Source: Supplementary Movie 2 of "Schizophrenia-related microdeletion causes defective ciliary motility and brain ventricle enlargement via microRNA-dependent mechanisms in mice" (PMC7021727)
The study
The authors use mouse models of 22q11-deletion syndrome, a chromosomal microdeletion associated with schizophrenia in humans, to study the size of the brain ventricles and the motile cilia on the ependymal cells that line them. Dgcr8, a microRNA-processing gene, is one of the genes in the deleted region.

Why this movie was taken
It is one of a pair, wild type (Movie 1) and Dgcr8+/- (this one), used to visualise ependymal flow, which is directed by ciliary beating. The lateral ventricle wall of an 8-month-old Dgcr8+/- mouse (one gene copy missing) was dissected, pinned in a dish as a whole-mount at room temperature, and 1-µm fluorescent latex beads were released over the dorsal surface of the lateral wall. Cilia are not labelled. Single panel, grey-scale fluorescence; tracking software marks individual beads in different colours, and coloured traces represent speed and direction. 20 frames per second; printed clock 0 to 14.95 s. Scale bar 100 µm.

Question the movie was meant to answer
In which direction, and how fast, do beads move over the ventricle wall of a Dgcr8+/- mouse?

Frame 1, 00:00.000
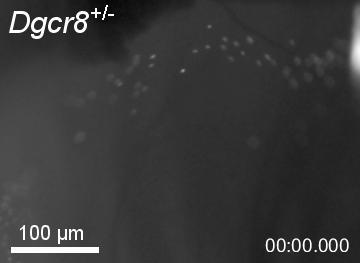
The lateral ventricle is lined by ependymal cells, each carrying a tuft of motile cilia on the surface facing the cerebrospinal fluid. Dynein motors bend the cilia in a fast power stroke and a slower recovery stroke. Work on other preparations shows that planar polarity aligns these strokes between neighbours, so the epithelium drives directed flow close to the wall, whereas bulk cerebrospinal fluid movement also depends on secretion and pulsation. In this dissected wall, blood pulsation and secretion-driven pressure are gone, so sustained directional transport would mainly report ciliary work, although release momentum or convection could contribute.

These ependymal cells have one copy of Dgcr8, whose protein partners Drosha to process primary microRNAs. Lower microRNA levels could alter ciliary beating, number or alignment; bead motion tests their combined output, not each separately.

At time zero the fluid over the wall already carries a loose, arching band of beads, extending about 300 µm from a bright object that is probably the bead source. Sharp and blurred beads suggest they lie at different heights, where cilia would drive them at different speeds. Some look slightly elongated, possibly from movement during exposure, but one frame cannot establish direction or speed.

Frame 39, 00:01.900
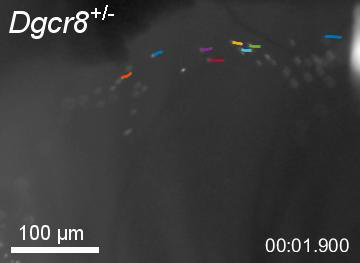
The ependymal surface of this Dgcr8+/- wall is sustaining directed flow: tracked beads travel together away from the probable source and bend with the arching band. Three followed from 0.3 to 1.9 s cover about 95–120 µm each, roughly 60–75 µm/s, without slowing systematically. About a dozen untracked beads leave the crest on the same course, so the stream is wider than the traces show. A bead is too small to coast, so moving fluid must carry it. The shared, steady course fits polarised cilia on many cells pumping the same way, although residual flow from the release remains possible.

One untracked, probably single, bead enters blurred about 50 µm inward of the band. It does not join it: it sharpens and follows a parallel arc of its own, quickening from about 30 to about 125 µm/s, so the fluid inward of the visible band is moving too, and faster. Beyond the band, another blurred bead runs on down the wall, slowing from about 90 to 35 µm/s.

I should correct the first note: many beads in the band never move, including the blurred cluster near the source, so they are probably stuck to the wall, and blur there need not mean suspended in fluid. Transport evidently continues with one Dgcr8 copy; whether it is altered requires the wild-type movie.

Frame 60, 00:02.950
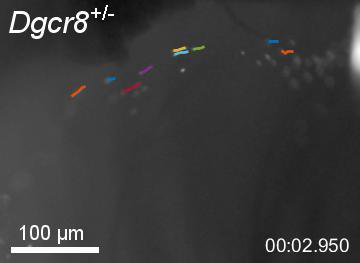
The ciliated wall keeps driving the same directed stream, and it now behaves more like a maintained conveyor than a burst spreading from the source. Seven of the eight beads tracked throughout cover roughly 58–75 µm in 1.05 s, about 55–70 µm/s. One near the source travels about as fast as those well downstream, which argues against a release jet that weakens with distance, though not against wider convection. Stuck beads stay put as tracked ones pass, so the tissue is not drifting.

The flow is not uniform. The eighth tracked bead, on the side away from the tissue edge, holds about 95 µm/s and overtakes its neighbours. The untracked bead on the inner course, which was never in the band, continues down the wall at roughly 145–160 µm/s, the fastest motion so far, and blurs again. Speed thus rises from the band inward; different fluid heights or regional differences in ciliary drive could explain this.

The stream also does not end with the traces. Out-of-focus beads beyond them move on down the wall at about 85–95 µm/s, so fluid is carried through this region and does not pile up there.

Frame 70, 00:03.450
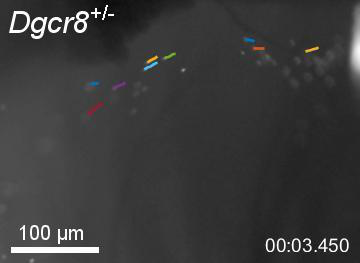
The cilia-lined wall keeps the same stream running with little change in drive. Six beads in the main arc travel about 28–38 µm in 0.5 s, roughly 55–75 µm/s. Each turns as it passes along the arc, as expected if the flow follows a stable path set by ciliary orientation, the tissue's contour or both. A newly tracked bead near the source joins the same course, probably at 80–100 µm/s, though only 0.15 s is available.

Downstream, neighbouring beads separate by speed. The fast bead still holds about 95 µm/s and draws level with a blurred neighbour that makes only about 40–45 µm/s. They end within about 30 µm of each other, and the faster one again lies farther from the tissue edge. Different heights in a sheared fluid, drag near the edge or uneven ciliary drive could each explain the gap; bead position alone cannot separate them. The leading track ends near 3.2 s, but blurred beads beyond it still move down the wall at about 90 µm/s, so flow did not stop. Stationary beads remain in place beneath the stream.

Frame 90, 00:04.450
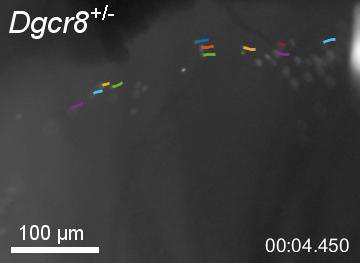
The cilia-lined wall keeps its stream running, and a slower reach appears downstream of the crest. Six beads followed for the full second cover about 53–70 µm. The hindmost of the downstream group makes nearly 70 µm/s, but those ahead of it slow to about 55 and the leading one averages about 53. Newly tracked beads near the source take the same route, as expected of a steadily pumped path. The upstream bead I put at 80–100 µm/s averages only about 70 µm/s over this longer window, so it is not unusually fast. A diagonal jump in one trace near the source is probably the tracker switching beads, not the flow turning.

The slower reach is not where the stream ends. Beads released by their tracks become wide blurred discs and run on down the wall at about 80–100 µm/s, so the fluid quickens again and probably changes height relative to the focus. Farther from the stream, a faint but sharp, untracked bead drifts back toward the source side at roughly 20 µm/s, while a disc passes about 40 µm away. Since fluid pumped along the wall must be replaced, this may be return flow in another layer, an eddy or convection in the dish.

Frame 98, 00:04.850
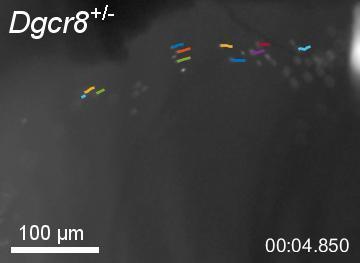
The ependymal cells keep the stream moving, still slower just beyond the crest. Upstream and across the crest, most tracked beads cover about 25–30 µm in 0.4 s, roughly 65–75 µm/s. Three side by side cross the crest and bend together past a stationary bright bead, so the fluid turns as a coherent sheet. Near the downstream end, two clear tracks make only about 50 µm/s. These beads may lie in a slower layer, cilia there may drive less strongly, or the projecting tissue edge may drag on the fluid.

Opposing fluid is a poor explanation. A blurred bead already past this slow reach runs down the wall at about 100 µm/s, so the stream quickens beyond it and does not stall. The faint sharp bead still drifts back at about 18 µm/s and slightly down the wall, and the blurred bead passes about 30 µm from it without either visibly deflecting, which favours different heights. A newly tracked bead beneath the crest moves faster, near 90 µm/s over 0.25 s, another sign of uneven flow. The leading downstream track ends near 4.7 s, which does not show that its bead stopped.

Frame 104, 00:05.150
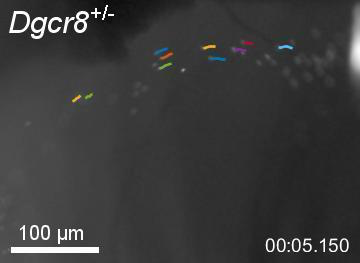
The ependymal cells sustain the stream with the same uneven profile, and no beat-to-beat pulsing shows in it, as expected if many cilia are averaged by viscous fluid, though 20 frames per second could miss it. Most tracked beads upstream and across the crest cover about 19–22 µm in 0.3 s, roughly 65–75 µm/s. The three abreast keep their spacing as they descend, and an untracked bead beside them keeps pace, so this shared motion does not depend on the tracker. The bead beneath the crest remains faster, at about 80 µm/s.

The two downstream beads still make only about 45–55 µm/s, so the slow reach persists, yet blurred beads ahead of them run on down the wall at roughly 80–100 µm/s. The slowing is therefore local. The faint bead advances the other way at about 20 µm/s, and its gap from the leading tracked bead shrinks from about 75 to 57 µm. Blurred stream beads are already passing it without visible effect, which favours layered return flow over two streams meeting head-on.

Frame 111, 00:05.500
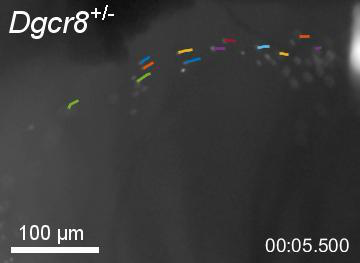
The ependymal wall keeps driving the stream, but the layer now visibly shears across its width. Of the three beads abreast, the one nearest the tissue edge makes about 57 µm/s, the middle one about 65, and the inner one about 83, catching up from behind; an untracked bead beside it matches its speed. So I should qualify the coherent-sheet reading: the beads share a path, not one speed. Drag near the edge, different heights or uneven ciliary drive could each explain this. Elsewhere, beads make about 58–83 µm/s, and one passes a small stationary bead that stays put. New tracks near the source take the same general direction.

Downstream, two tracks appear to merge, probably a tracker identity swap, so the speed and brief stall there are not reliable evidence that flow is slowing. The faint bead beyond still drifts back at about 16 µm/s, and its gap to the leading trace is now about 48 µm. The counterflow therefore persists, but its cause is unresolved.

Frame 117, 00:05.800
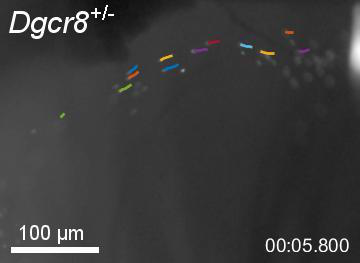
The ciliated wall keeps the stream running, and its uneven speed now looks organised across the stream. In three separate groups along the arc, the bead farther from the tissue edge is faster: about 61 versus 69 µm/s at the crest, 78 versus 90 just beyond it, and 57, 70 and 81 across the three abreast. An untracked bead beside the innermost of these again keeps pace, so the gradient is not a tracking artefact. A repeated order fits drag near the edge, or stronger ciliary drive inward, better than random bead heights, though the sample is small.

At the downstream end, the leading trace turns down the wall and shrinks over the last 0.1 s. This is probably its track ending, not flow stalling: a blurred bead just ahead keeps running down the wall at about 100 µm/s. It passes within about 25 µm of the faint bead still drifting back at about 16 µm/s, and neither visibly slows. The two motions therefore probably occupy different heights.

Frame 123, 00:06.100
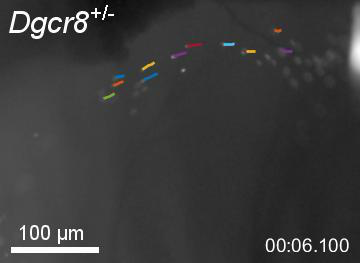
The ependymal wall keeps driving the arc of flow, and speed still rises away from the tissue edge. Over 0.3 s, the two beads crossing the crest make about 74 and 85 µm/s, the next pair downstream 72 and 85, and the three abreast beyond them about 57, 65 and 71, the inner bead faster in each group. Speed also varies along the stream: the three abreast are slower than those nearer the crest, and upstream beads make about 45–68. Flow may quicken where it rounds the crest and slow as it spreads past the projecting tissue, or ciliary drive may differ locally. The bright stationary bead stays put as the stream passes.

Far downstream, the shrinking track ends early in the interval, but the wide, very faint disc at its end continues down the wall at about 70–75 µm/s. It passes within about 15 µm of the small bead still drifting the other way at about 18 µm/s, and neither visibly stops or turns aside. The two motions therefore probably lie at different heights, and this looks like layered or curved return flow, not streams meeting head-on. The small bead now heads more down the wall than before, which fits a curved course, though the distance is short.

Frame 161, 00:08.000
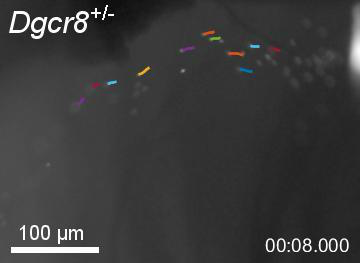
The ependymal wall is still pumping along the same route after 8 s. A bead that appears beside the probable source makes about 55–65 µm/s, like those before it, so the drive is not running down.

Following single beads shows that speed depends on place. One near the tissue edge quickens from about 37 to 50–58 µm/s approaching the crest; another holds nearly 80 past it, then drops to about 60–65. Two further ahead fall from about 75 to 40–50. The bend probably lies where ciliary drive is strong or flow converges, though height changes remain possible.

Downstream, the stream fans out. The two beads nearest the edge slow to below 40 µm/s before their tracks end, while an inner bead falls from about 90 to 70 and turns down the wall. This adds support for the edge-to-inward gradient. The slow reach is only local: blurred beads beyond the traces continue down the wall at about 65–75 µm/s. The small sharp bead keeps about 19 µm/s, now mostly down the wall but still shifting toward the source side while the stream moves away from it. It is therefore still not part of the stream, as expected of curved return flow in another layer, although convection remains possible.

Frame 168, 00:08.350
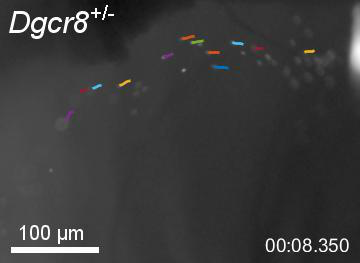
The ependymal wall keeps pumping at the same overall rate, and the clearest change is where the stream leaves the crest. The leading bead, still making about 65–75 µm/s, turns steeply down the wall and blurs into a wide disc. The fluid there is therefore probably carrying it to another height, or the curved wall falls away from focus, so speeds downstream may reflect fluid layer as well as ciliary drive. The two beads behind it remain slower, at about 47 and 50.

Before the crest, speed rises away from the tissue edge, about 56, 71 and 80 µm/s across three beads, supporting the inward gradient. At the crest, though, the order reverses: the edge-side bead makes about 72 against 57, so the gradient is not uniform. One bead's trace moves clear of an untracked bead that stays put, probably one stuck to the wall.

A new track near the source moves at about 55–65 µm/s, so supply and drive continue. The faint bead beyond still drifts mainly down the wall, at about 21 µm/s.

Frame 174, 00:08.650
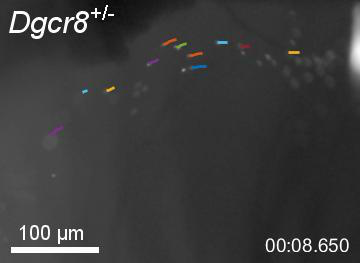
The ciliated wall keeps its steady drive, and the fluid leaving the arc shows strong shear. The leading bead, now a wide disc, still descends the wall at about 80–90 µm/s, at least as fast as before, so it has not entered slack fluid by leaving focus. The small, sharper bead below makes only about 24 µm/s on a different course: both move down the wall, but the disc also moves away from the source and the small bead slightly back toward it, so their paths differ by roughly 55°. Their gap closes from about 54 to 38 µm. Different focus and direction suggest different heights, with one layer sliding over another. Locally different ciliary drive around the lower bead is the alternative.

Behind them, the bead nearest the edge loses its track and the next slows to about 42–50 µm/s, while a third holds about 58. Before the crest, speeds again rise inward, about 58, 73 and 80 µm/s, but at the crest the edge-side bead is faster, about 70 against 64. The inward gradient is therefore local, not a rule for the whole stream.

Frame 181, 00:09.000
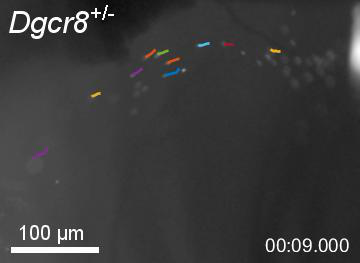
The ependymal wall keeps its stream moving at the same overall rate, while fluid beyond the arc still moves in more than one direction. The wide-disc bead travels down and outward at about 90 µm/s, whereas the small sharp bead moves down but slightly back toward the source at about 23 µm/s. Their courses differ by roughly 60°, and the fast bead is passing to one side without visibly diverting the slow one. A turning return flow or eddy in a different layer from the fast stream fits this; locally different ciliary direction is also possible.

Just past the crest, the innermost bead passes close to the bright stationary bead at about 90 µm/s without dislodging it, consistent with an attached bead. The small jog in its trace is probably tracker confusion. Its three neighbours toward the edge make about 64–74 µm/s. Upstream beads hold about 53–62, and the last clear downstream track about 50, so the place-dependent pattern persists.

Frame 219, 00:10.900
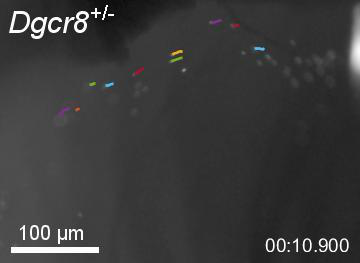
The ependymal wall keeps pumping steadily: a bead newly tracked beside the source makes about 57–60 µm/s, matching its predecessors. The stream again fans out past the crest. The innermost bead holds about 80–95 µm/s and turns steeply down the wall before its track ends, while three nearer the tissue edge slow from about 50–80 to 30–40. A second set of beads repeating this split suggests a stable feature of the wall, such as local ciliary drive or contour, rather than chance. One edge-side bead slows to about 40, then recovers to about 60 as it blurs and turns down, so the slow reach is short and fluid quickens again beyond it; a change of fluid layer probably contributes.

Two beads also travel along a separate lane nearer the tissue edge, one at about 45–60 µm/s and the other at only about 25–40, so the driven sheet is broader than the main arc and slower at its edge. The parked beads below that lane stay in place. The small sharp bead drifts down and back at about 24 µm/s on a nearly straight course, which weakens the tight-eddy reading and leaves broad return flow or convection.

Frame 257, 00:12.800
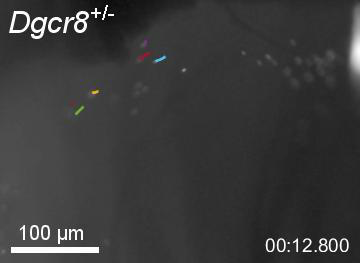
The ciliated wall is still moving fluid at about 60 µm/s with almost no fresh beads arriving. No new bead joins near the source, leaving the upstream stretch empty except for parked beads. The one bead still on the main path holds roughly 57–68 µm/s throughout. Motion that outlasts the bead supply argues further against release momentum, though not against convection; the empty stretch reflects missing tracer, not stopped flow.

I should qualify "separate lane": its two beads bend toward the main arc and finish nearly abreast of that third bead, so the flow converges past the crest. One quickens from about 36 to 60–70 µm/s, while its neighbour nearest the tissue edge slows from about 50 to 33, as drag or weaker ciliary drive there would predict.

Downstream, the edge-side/inner split recurs: beads nearer the edge slow to about 40, while the inner one falls from about 77 to 55 and turns down the wall. Three leading tracks end, but blurred beads beyond them continue down the wall at about 65–80 µm/s, so fluid is still passing through. The small sharp bead also persists, drifting down and back toward the source at an unchanged 22–24 µm/s toward the lower limit of view. Its steadiness suggests a lasting, slower flow outside the stream, either return flow or convection.

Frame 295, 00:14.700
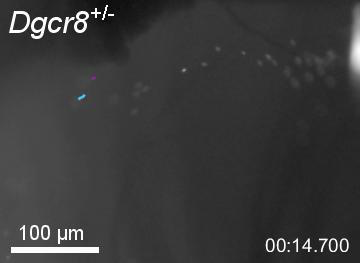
The ependymal wall is still driving the same stream, and fresh beads now confirm this. At least two untracked beads emerge from among the parked ones and move along the previously empty upstream stretch. The one nearer the tissue edge holds about 63–72 µm/s; the inner one starts at about 70 and quickens to nearly 90 as it nears the crest. This supports my reading that the gap reflected missing tracer, and shows the inward rise in speed developing along the stream.

Past the crest, the slowing repeats. The bead that had held 57–68 µm/s falls smoothly to about 42, and a leading bead slows to about 40 or less before its track ends; blurred beads beyond still move down the wall at about 55–75, so this reach is slow but not stagnant. The edge-side bead instead rises from about 30 to 45 as it rounds the projecting tissue, then makes about 40 until its track fades. Edge drag therefore cannot be uniform; local contour, ciliary drive or fluid height must also matter.

Near the end of the movie, this Dgcr8+/- wall still sustains directed flow, mostly about 40–90 µm/s. Whether that is normal requires the wild-type comparison.

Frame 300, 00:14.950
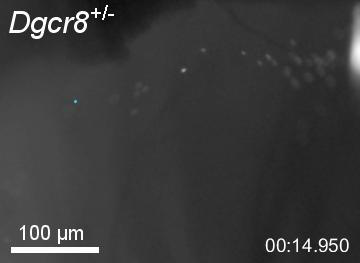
The ependymal wall is still driving directed flow when the recording ends, and two untracked beads show it best. The one nearer the tissue edge crosses toward the crest at a steady 65 µm/s or so, while the inner one makes about 90–95, so fluid again moves faster inward here. The inner bead reaches the bright stationary bead and overlaps it in the last frame without displacing it. Whether it passes above or touches cannot be told, because the movie stops.

Past the crest, the remaining tracked bead advances until about 14.8 s, then its trace shrinks to a point, probably because the track ended rather than because flow stopped.

Overall, this Dgcr8+/- wall carries beads away from the source along a persistent arc, mostly at 40–90 µm/s. The flow slows and fans out just beyond the crest, then quickens again as blurred beads run on down the wall. Polarised ciliary beating is the likeliest driver, but without visible cilia convection is not excluded. Room temperature probably lowers these speeds below those in the living brain, and any effect of losing one Dgcr8 copy must be judged against wild type.

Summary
Ependymal cells line the lateral ventricle, and work on other preparations shows that their polarised motile cilia beat together to drive fluid along the wall (PMC9315228). This movie shows the transport, not the cilia. With blood pulsation and secretion-driven pressure removed by dissection, the Dgcr8+/- wall still carried beads for the whole 15 s, so ciliary beating is the likeliest motor. By 1.9 s, beads moved together away from the probable source and along an arc near the tissue edge. Speed along the first 250 µm from the source did not decay, and beads arriving near the source at 8–11 s moved about as fast as earlier ones, which argues against release momentum. Just beyond the crest the stream slowed and fanned out, with inner beads turning down the wall. It did not stop there: throughout the movie, beads that left their tracks went on down the wall as blurred discs, mostly at 65–100 µm/s. Fresh beads were scarce around 12.8 s, but flow continued, and untracked beads crossed the upstream stretch at the end. Many other beads stayed parked, showing that the tissue was not drifting.

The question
Beads move away from the probable source, along the arc beside the tissue edge, over its crest and then down the wall. Most tracked beads travel at about 40–90 µm/s, with a median near 63. Some fall to 30–40 just beyond the crest, and one untracked inner bead reaches about 125–160. The intervals ending at 1.9, 4.45, 6.1 and 9.0 s show this best, and 14.7–14.95 s shows it persisting. The movie answers direction within the field, but not anatomically, because no axes are marked. My speeds are estimates, bead height is unknown, and this is one animal at room temperature. In the paired wild-type movie, beads follow a similar arc away from a bright source, but tracked beads run at a median near 103 µm/s. The gap is widest on the upper arc, about 130–140 against 60–70 between 100 and 250 µm from the source. Farther down the wall the wild-type beads slow to about 70–85, while the untracked Dgcr8+/- discs make similar speeds, so tracked beads alone may overstate the difference. Slower flow with one Dgcr8 copy is therefore suggested, and the study's legends describe more disorganised ciliary beating in these mice. However, one recording of each, with uncertain bead height and tissue region, cannot establish the cause.

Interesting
First, beads repeatedly slow and fan out just beyond the crest, then quicken down the wall. Regional ciliary drive, the projecting tissue or a change of height could set this. I am fairly sure of the pattern, not the cause. In other lateral-wall preparations, ciliated cells form domains with different beat directions, and local flows bend between them (PMC11870595). Fast imaging of labelled cilia and basal-body orientation, mapped onto bead speed, would test it.

Second, inner beads usually outrun edge-side ones, and the fastest bead ran about 50 µm inward of the main band. The order fails at the crest at 8.35–8.65 s. Edge drag, bead height or uneven ciliation could explain it. I am moderately sure of the difference, which is local. Three-dimensional bead tracking in walls trimmed at different positions would separate these.

Third, one small sharp bead drifts slowly against or across the stream from about 4 to 13 s at about 16–25 µm/s, its course curving from toward the source to mostly down the wall. Fast blurred beads pass within about 15 µm without visibly deflecting it, so it probably lies at another height. This may be return flow or convection in the dish. I am confident of the motion but not of its cause, because it rests on one bead. Depth-resolved tracking before and after stopping the cilia would test whether either flow needs beating.

